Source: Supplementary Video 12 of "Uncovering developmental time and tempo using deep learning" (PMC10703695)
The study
The authors train a neural network (a "Twin Network") on images of normally developing embryos. It scores how alike two embryo images are, and they test its use for staging and comparing embryos, including drug-treated ones.

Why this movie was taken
It is one of a series pairing untreated zebrafish embryos with embryos in which one signalling pathway was altered, here by exposure to retinoic acid (+RA; dose not given). Middle panel: one untreated embryo. Right panel: one +RA embryo. Each represents a group of 44. Images are greyscale, with no fluorescent marker described. Left panel: cosine similarity to the untreated reference group at matching timepoints (1.0 is the top of the axis), as mean with s.d. envelope; the whole curve is visible throughout, and a red dashed line marks the current time. The plot's time axis is in minutes of acquisition. Imaging runs from 2.0 to 26.0 h postfertilization, with images 2 min apart; successive movie frames may repeat. Scale bars 500 µm.

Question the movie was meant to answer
Does an RA-exposed embryo look different from an untreated one of the same age, and if so when and in what way?

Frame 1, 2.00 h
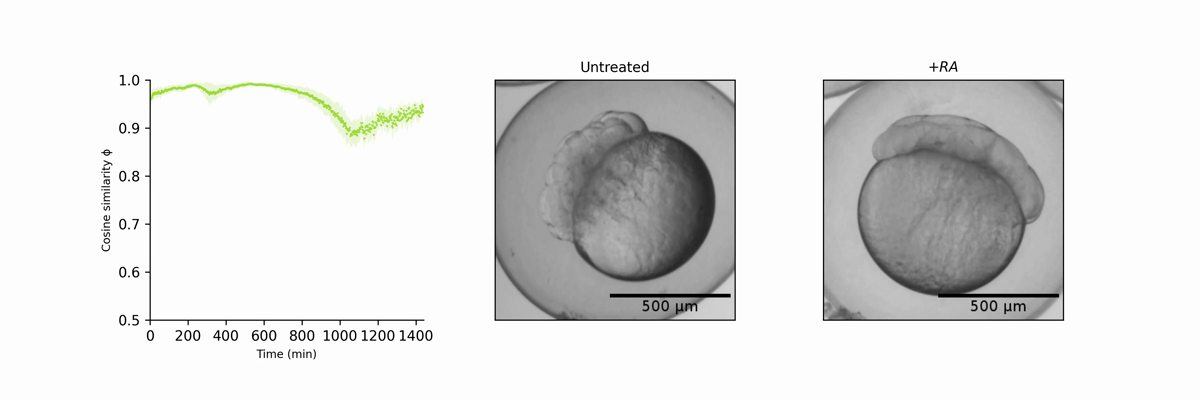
Each zebrafish embryo is a cap of dividing cells (the blastoderm) on a single large yolk cell, enclosed in a transparent chorion. At 2 h both are in cleavage: maternal proteins and RNAs drive rapid, nearly synchronous divisions without growth, so cells become smaller while the embryo keeps its overall size. The untreated embryo shows this best, with large rounded blastomeres bulging from its cap. The cap of the +RA embryo looks smoother, but it lies at a different angle and its cell borders are poorly resolved, so I would not read this as a drug effect.

Retinoic acid is a small lipophilic molecule that enters cells and binds nuclear receptors (RARs) that regulate transcription. In other zebrafish work, the zygotic genome is activated broadly only at about 3 h, and graded RA later helps pattern the hindbrain, trunk and somites; excess RA posteriorizes the neural axis and truncates the head. An early transcriptional effect should therefore be small now, with visible defects probably emerging once the axis forms.

The group curve fits this: similarity starts near 0.97, stays high through most of the first 12 h or so apart from a slight dip around 7 h, then falls to about 0.89 near 20 h before partly recovering. The score shows when the groups diverge, but not which tissue is responsible.

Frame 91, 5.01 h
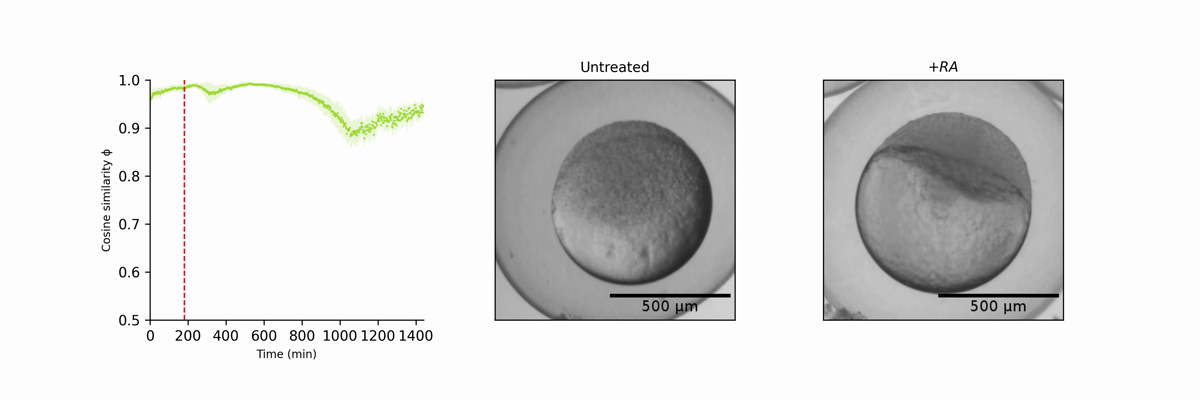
Both embryos have passed from cleavage through the blastula stage and begun reshaping toward epiboly, the spreading of the blastoderm over the yolk. Between 2 and 3 h, division without growth reduces the large blastomeres to a fine-grained mass heaped on the yolk. From about 3.5 h that mound flattens, until blastoderm and yolk share one nearly spherical outline. In the untreated embryo the blastoderm edge also advances over the yolk.

In other zebrafish work, divisions slow and desynchronize near 3 h as the zygotic genome activates; the yolk then domes upward, deep cells intercalate radially and thin the sheet, and yolk-cell microtubules help pull its margin. Those processes probably drive the change here.

The +RA embryo's margin seems less advanced, but tilt could explain this, and group similarity rises to about 0.985. RA has therefore not clearly disrupted early division or spreading. The +RA embryo's distinct blastomeres at 2.5 h also support discounting its earlier smoothness.

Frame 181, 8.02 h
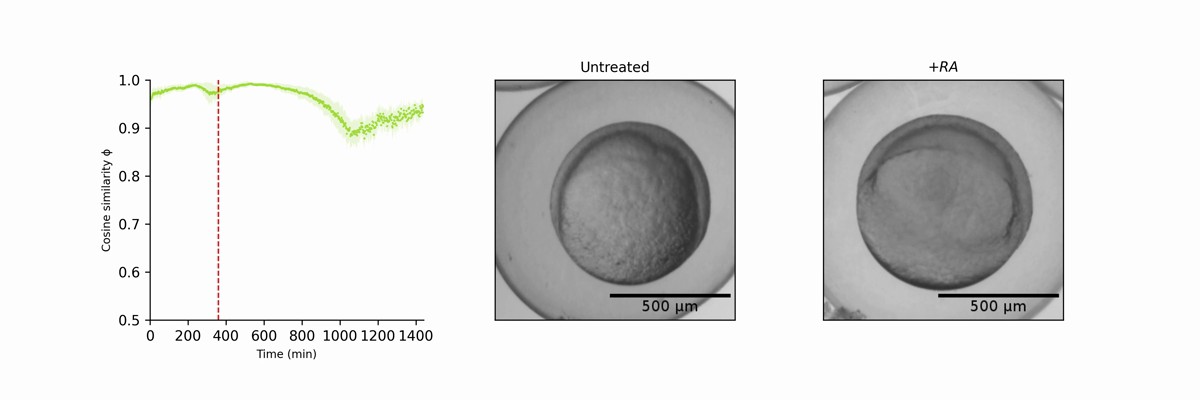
Both embryos are now gastrulating while epiboly continues. Between 5 and 6 h each turns its animal pole toward us, so by about 6 h blastoderm cells fill the visible face. That is a change of view rather than complete spreading: in this study's untreated embryos seen from the side, the margin is only near the equator at this age. Soon a rim thickens inside the outline: a near-complete ring in the untreated embryo at 6.5 h, but only a faint arc in the +RA embryo, whose arc is strong by 7 h though still open on one side. This is probably the germ ring, where Nodal-induced mesendoderm precursors turn inward beneath the epiblast, doubling the layer. By 8 h the rim is lopsided in both. Dorsal convergence toward the shield could do this, but so could tilt, and I cannot identify a shield with confidence.

Group similarity dips from about 0.99 at 6 h to 0.97 just after 7 h, then starts to recover. A small lag in gastrulation onset would fit, but the study's Shh-inhibited group dips about as low at 7 h and its Wnt-inhibited group slightly, so the dip is not specific to RA and may reflect how orientation and stage spread affect the score while the rim appears. RA-treated cells still gastrulate, and any patterning change is not yet visible in their shape.

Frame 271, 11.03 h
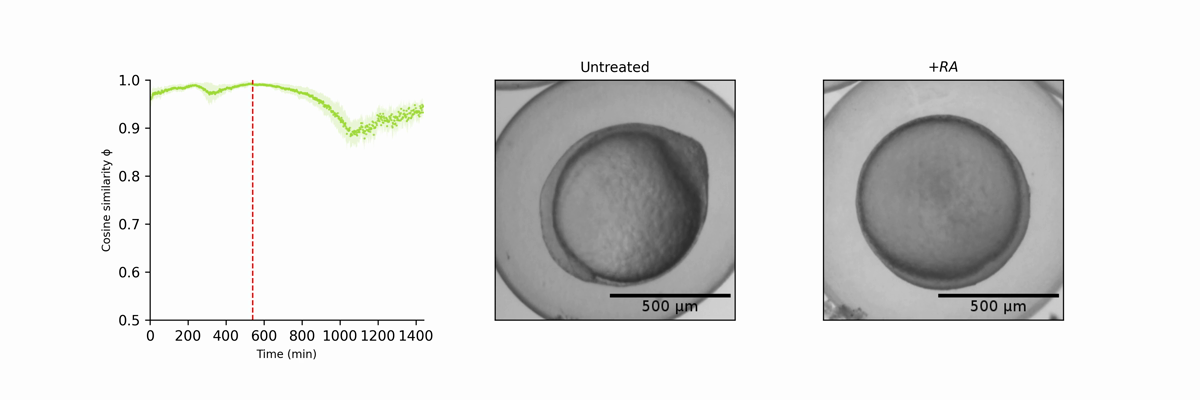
The untreated embryo is finishing gastrulation and raising a body axis. Its rim closes into a full ring by about 8.7 h and it stays nearly spherical until about 10 h, then changes quickly: a bulge appears by 10.4–10.5 h and enlarges by 11 h, while a second thickening spreads along the opposite side of the yolk. These are probably the two ends of the axis, head and tailbud, though I cannot tell which is which. In other zebrafish work, epiboly closes near 10 h as convergence and extension gather cells dorsally; neural plate and somites then thicken the axis.

The +RA embryo carries its own rim around the remaining arc, its edge bulging slightly past the outline at 8.5–8.8 h, until by about 9.1 h a layer of tissue encloses the whole yolk, thickest along one side. Epiboly and internalization have therefore probably continued. It then stays round to 11 h. Head truncation or delay could explain this, but so could an axis facing toward or away from us: two of four untreated example embryos in this study also look nearly round at 11 h. Group similarity has recovered to its peak, about 0.99, favouring orientation as a major contributor. RA may already be changing positional identity, but no group-wide shape defect is evident.

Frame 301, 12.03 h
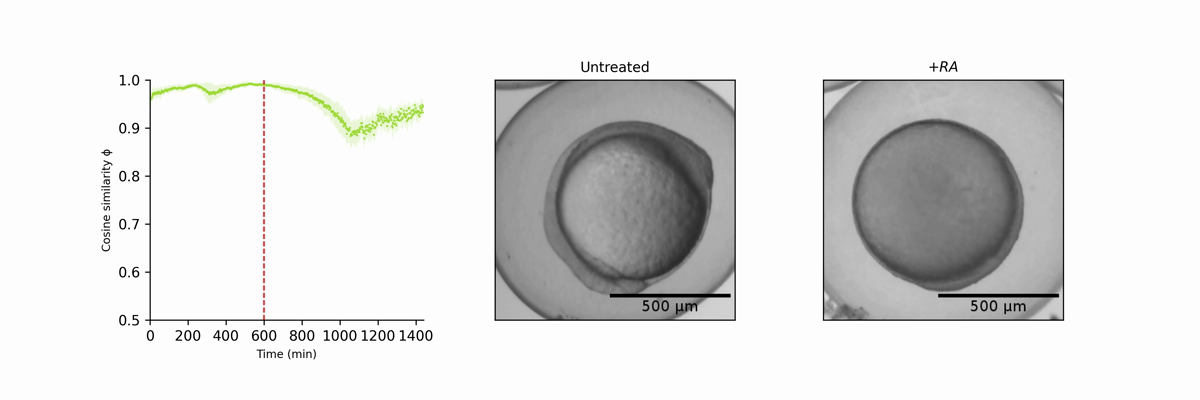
The untreated embryo is lengthening its body axis around the yolk. Its lower end advances steadily along the underside and swells into a small, creased bulge, while the larger bulge at the other end shifts slightly the opposite way and sharpens. Rotation in the plane of view would carry both ends around in the same sense, so real elongation is likely. Convergence and extension of notochord and neural tissue, plus tailbud growth, probably drive it. The sharpening bulge, which starts to overhang the yolk, is more likely the tailbud, and the broad band of tissue ending in the creased tip the head, but this is tentative. Somites normally form about every 30 min by now in zebrafish, though I cannot resolve their boundaries.

The +RA embryo remains nearly round, with only a slightly more distinct raised layer along one side. Failed elongation would produce this, but so would viewing the axis face-on. Group similarity is still about 0.99 and only starting to slip, which argues against axis failure across the group. RA-altered positional identity, if present, has yet to become a consistent difference in shape.

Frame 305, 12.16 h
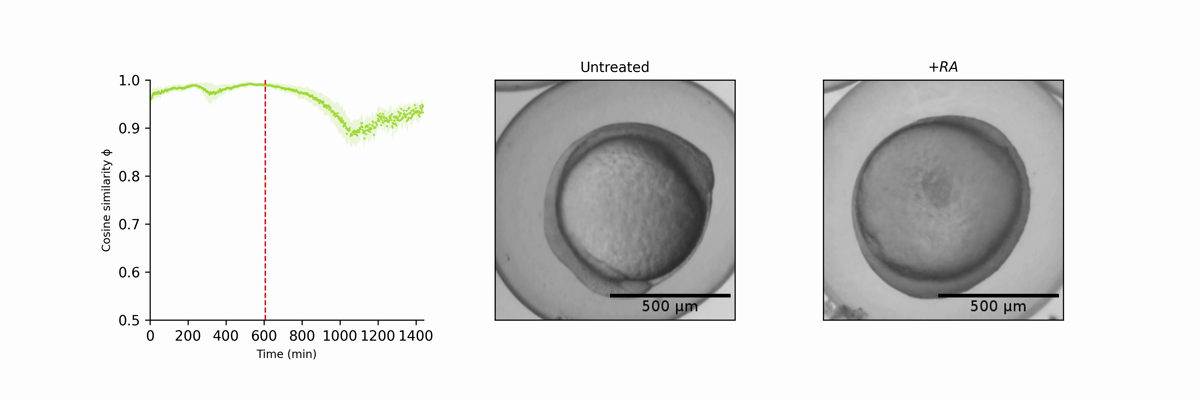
The +RA embryo rolls inside its chorion and reveals that it has built a body axis. Within about four minutes, by 12.09 h, its nearly uniform outline gives way to a thick layer of tissue running around one side of the yolk, broadest underneath, and then the view holds almost steady. Convergence and extension could not build that much tissue so fast, so it must have formed earlier, facing toward or away from us. This settles the doubt in my 11 and 12 h notes: orientation hid the axis, and its absence is no longer a credible RA effect in this embryo.

Zebrafish muscle contractions normally begin several hours later, so the roll is probably passive, perhaps as the growing axis shifts the embryo's balance.

The +RA axis lacks the sharp end-bulges of the untreated embryo, which barely changes. Reduced head tissue could explain that, but the view may still be oblique, and group similarity remains near 0.99.

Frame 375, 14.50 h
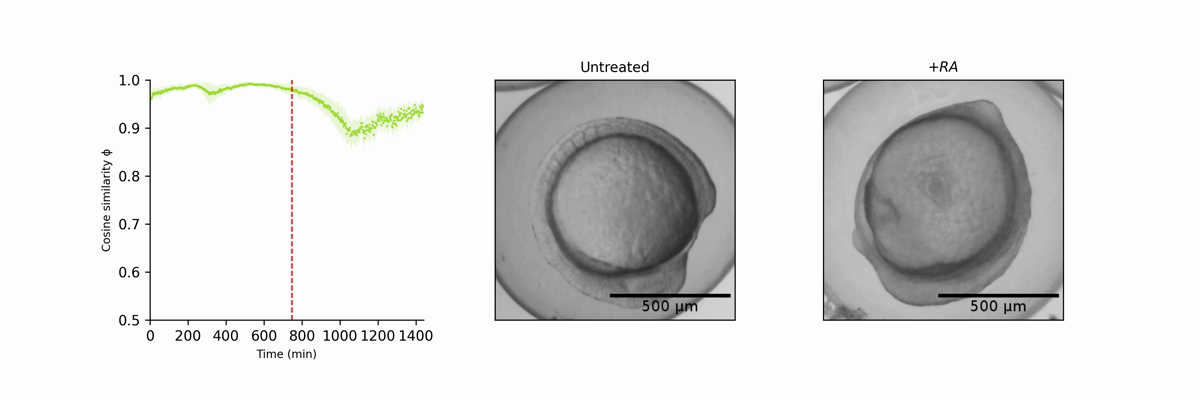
The untreated embryo is now segmenting its trunk mesoderm. Faint boundaries appear midway along the axis at about 12.5 h; they outline about four block-like somites by 12.8 h and six or more by 14.5 h, near the usual zebrafish pace of about one every 30 min. The blocks already formed slide gradually toward the creased lower end, while a smooth, layered stretch between them and the sharp bulge stays unsegmented. That stretch is probably presomitic mesoderm beside the notochord, so the sharp bulge is more likely the tailbud and the thickening lower end the head. The lower end also advances around the yolk, so elongation continues alongside segmentation. In other zebrafish work, an oscillating her/hes clock and receding Fgf and Wnt signals set each boundary; RA normally helps keep left and right somites in step.

The +RA embryo gradually raises a pointed bulge at one end of its axis, then a smaller one beside a dimple in the yolk at the other. The missing bulges at 12.16 h may therefore have reflected delay or an oblique view. I see no somites here, but tilt could hide them, and I cannot yet assign head and tail. Group similarity slips only to about 0.98, so divergence is just beginning.

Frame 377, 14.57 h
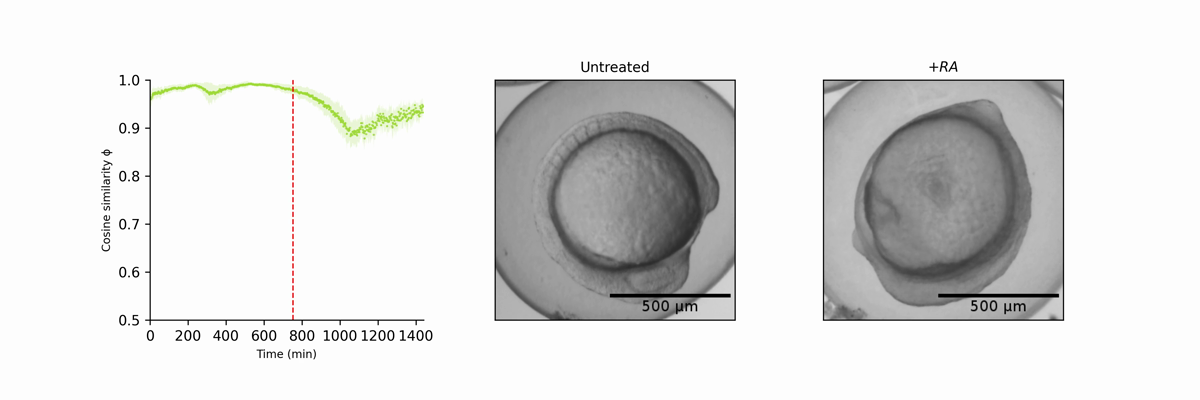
The untreated embryo and its chorion have shifted together by about 25 µm within about four minutes, too fast for growth, so this is probably a passive movement. The slightly changed view clears an oval outline within the lower bulge that was only hinted at before, probably the optic primordium, which normally grows out of the forebrain by this stage.

This strengthens the reading of the lower end as head and the sharp bulge at the other end as tailbud. The somites fit it too, because smooth, layered tissue runs from their row to the sharp bulge, as expected of presomitic mesoderm and notochord not yet flanked by somites.

The +RA embryo is unchanged. I see no comparable eye outline in it, which would fit RA-induced loss of anterior head, but its different tilt could hide one. Group similarity stays near 0.98.

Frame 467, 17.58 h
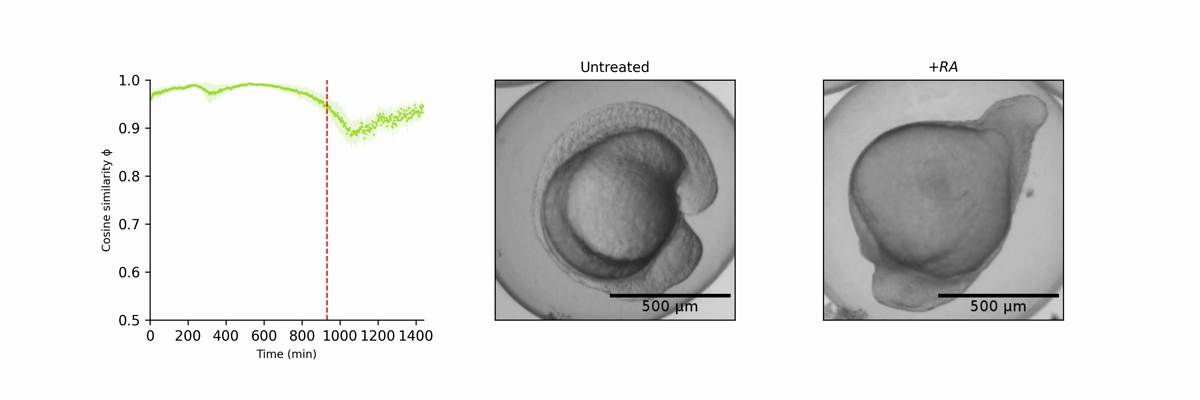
The untreated embryo is growing a tail and freeing it from the yolk. Its tailbud protrudes by 15.6 h and forms a free, curved tip by 16 h, while visible segmentation extends tailward. Presomitic progenitors and notochord extension probably drive this growth. From about 17 h the yolk indents beside the tail, likely the start of yolk extension. The head also rounds out, but the optic outline becomes unclear after 15.6 h.

The +RA embryo has segmented its trunk too: block-like somites appear beside its yolk from about 15.6–16 h, and at least five are clear at 16.4–16.8 h. Excess RA has therefore not abolished somite formation here. The layered tissue runs from these blocks to the pointed end, which lengthens into a short, outward-pointing projection, probably the tail; the broad lobe at the other end is probably the head, still without a visible eye. Then, mainly between 16.9 and 17.4 h, the trunk leaves the profile: the band of tissue outside the yolk thins from about 150 to about 40 µm and the somites disappear from view. Tissue could hardly vanish so fast, so the trunk has probably rolled to the far side of the yolk, which also makes the head lobe look smaller and the axis straighter.

Group similarity falls faster, from 0.98 to about 0.945. Much of the divergence therefore precedes or accompanies this roll, and it is not confined to this embryo.

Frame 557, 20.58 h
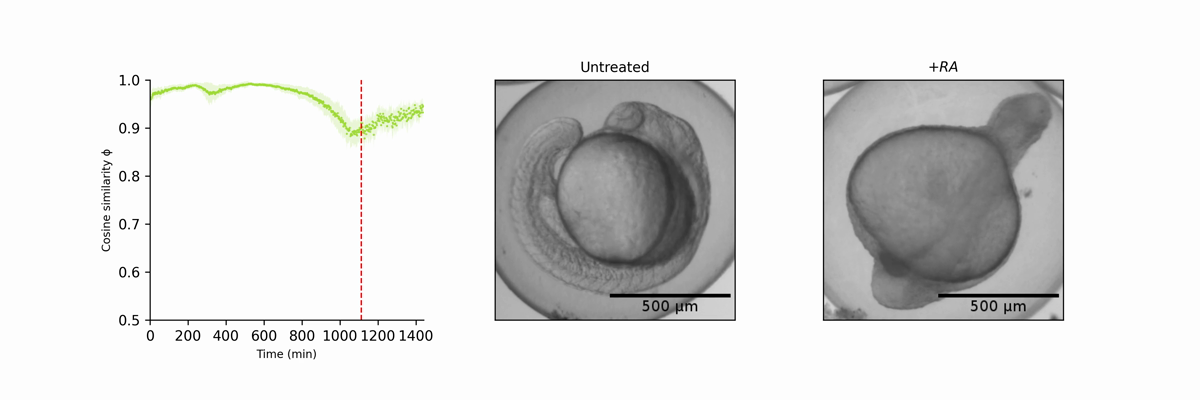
The untreated embryo refines its trunk and tail, then begins to coil. By 19 h the yolk beside the tail has narrowed into a cylindrical yolk extension, the tail lengthens, and somite boundaries sharpen into slanted, chevron-like blocks, as expected of maturing muscle. Until about 20.1 h it makes only small, abrupt rolls, at 17.9 and 19.6 h. At 20.25 h trunk and tail bend out of shape and have returned by the next view about four minutes later, so muscle is probably contracting. From 20.38 h head and tail swing to a new position in every view, at one point by nearly half a turn in about four minutes. Zebrafish spinal circuits normally start spontaneous coiling near 17 h, and probably power this. The turns expose a round eye outline, confirming the head.

The +RA embryo barely shifts, which could reflect weak or absent movement. Its tail projection lengthens slightly, narrows and begins to darken. From about 18 h a dark band crosses the yolk from head lobe to tail base, probably the trunk seen through the yolk, so its somites are hidden rather than shown to be lost. I see no eye or yolk extension. A truncated head looks likely, but this view also hides part of it.

Group similarity bottoms near 0.89 at about 19.6 h and becomes noisier. The study's Wnt- and Shh-inhibited groups also fall to about 0.90 near 20–22 h, so posture may add to any RA effect.

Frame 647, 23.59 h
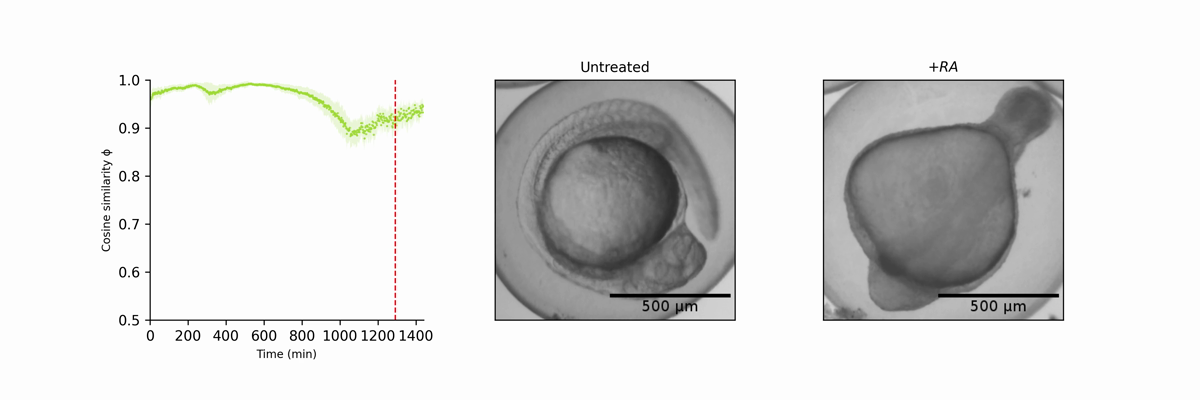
The untreated embryo is now strongly motile and is refining its head and tail. It takes up a different pose in almost every view about four minutes apart, and its tail folds sharply at 21.45 and 21.52 h and has opened again by 21.59 h. At 22.12 h its body is smeared around the yolk while the chorion stays sharp, so it was caught in mid-turn. Bending and fast turning together point to spontaneous muscle contractions, driven in zebrafish by spinal motor circuits. At 22.1 h an eye and a small oval outline farther back, probably the otic vesicle, show that sensory organs are forming; by 22.6 h the tail is slender and tapered, beside a yolk extension.

The +RA embryo holds the same pose throughout, making failed or very weak motility more likely, though it could be wedged or deteriorating. Its tail projection steadily darkens into a knob on a narrowed neck and the yolk becomes angular toward it, so its tissue is still reshaping; compaction or degeneration could darken the knob. I see no eye or yolk extension, and the trunk still lies behind the yolk.

Group similarity recovers to about 0.92, but this embryo is not becoming more normal; pose variation among moving untreated embryos may complicate the score.

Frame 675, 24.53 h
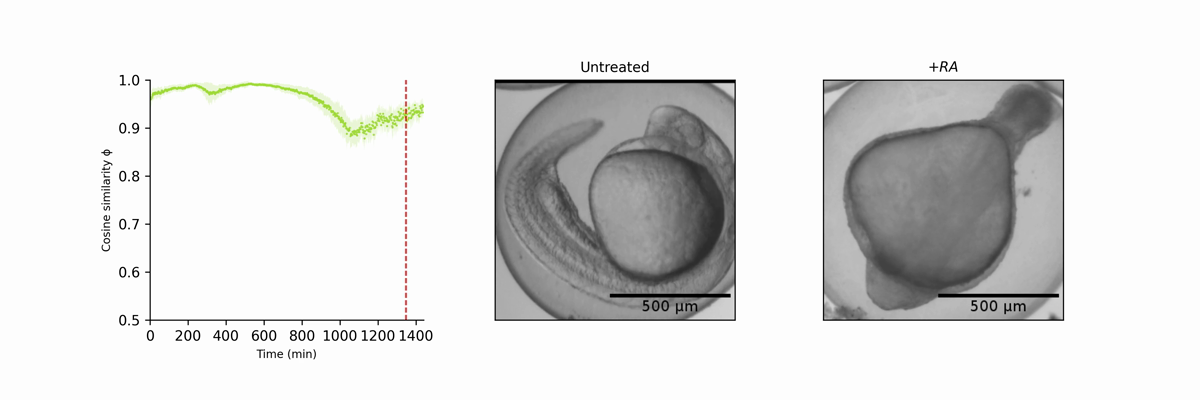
The untreated embryo is bending its body actively. Between about 24.2 and 24.33 h its tail goes from a smooth curve to a sharp fold; it is partly out of the focal plane at 24.40 h, and by 24.5 h it has uncoiled, leaving head and tail in very different positions. Passive rolling would not change the body's own shape, so this is again direct evidence of muscle contraction. In zebrafish, spinal circuits drive alternating coils at this age; each lasts about a second, so most fall between images. The new view shows a well-formed eye, a yolk extension along the trunk and a clear space between head and yolk, probably where the pericardium is forming, though I cannot see a heartbeat.

The +RA embryo keeps its pose and outline. It segmented its trunk earlier, so if it is paralysed the fault probably lies after somite formation, in muscle maturation or its spinal drive; in other work, zebrafish dusp27 mutants form somites yet are nearly paralysed (PMC3917250). It could still be wedged or dying. Its edges stay intact, with no sign of rapid breakdown.

Group similarity edges up to about 0.93, still below its earlier peak.

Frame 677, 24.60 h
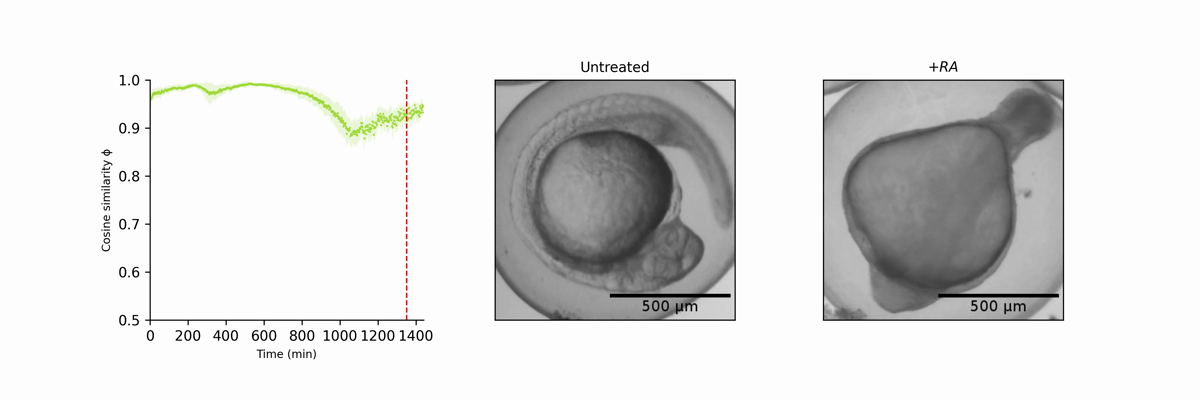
The untreated embryo has turned itself within its chorion, probably by one or more rapid coils pushing against the wall. By 24.56 h, roughly one imaging interval later, its head and tail have both swung about a third of a turn in the same direction, and the pose then holds. The body still curves from head to tail in the same sense, so this is mostly rotation in the plane of view rather than a flip. The brain and eye region looks different and the somites now line the outer edge of the trunk, suggesting some roll as well. The thin-walled space between head and yolk turns with the body, which supports its being part of the embryo, probably the pericardium.

The +RA embryo does not move, extending the contrast in motility without separating paralysis from wedging or decline. Group similarity stays near 0.93. Such sudden pose changes could contribute to the scatter in its late values, independently of any RA-induced patterning change.

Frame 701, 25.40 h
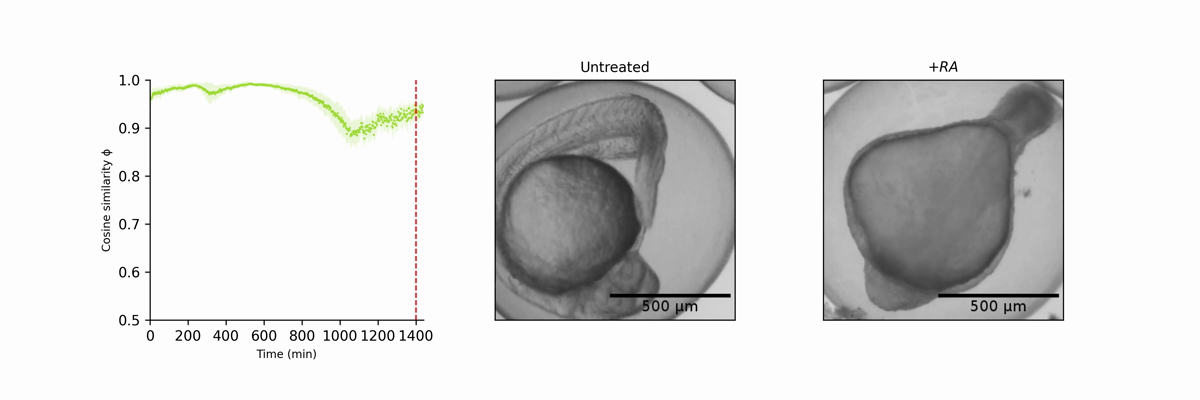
The untreated embryo is coiling often enough to reposition itself repeatedly. It rests in nearly the same pose until 24.73 h, then looks different in almost every view about four minutes apart. The tail lies across the yolk at 25.13 h and folds sharply back toward the head by 25.40 h, which requires active bending. The body always curves from head to tail in the same sense, so it keeps roughly one flank toward us while spinning. Spinal circuits driving trunk muscle probably power this; the chevron-shaped muscle blocks are clear at 25.40 h. At 25.13 h, two small spots inside the oval behind the eye look like otoliths, strengthening the otic vesicle reading.

The +RA embryo stays still and shows no comparable sensory organs, while its trunk muscle remains out of view behind the yolk. Weak or absent motility remains likely, but wedging or decline is not excluded. Group similarity is still about 0.93–0.94.

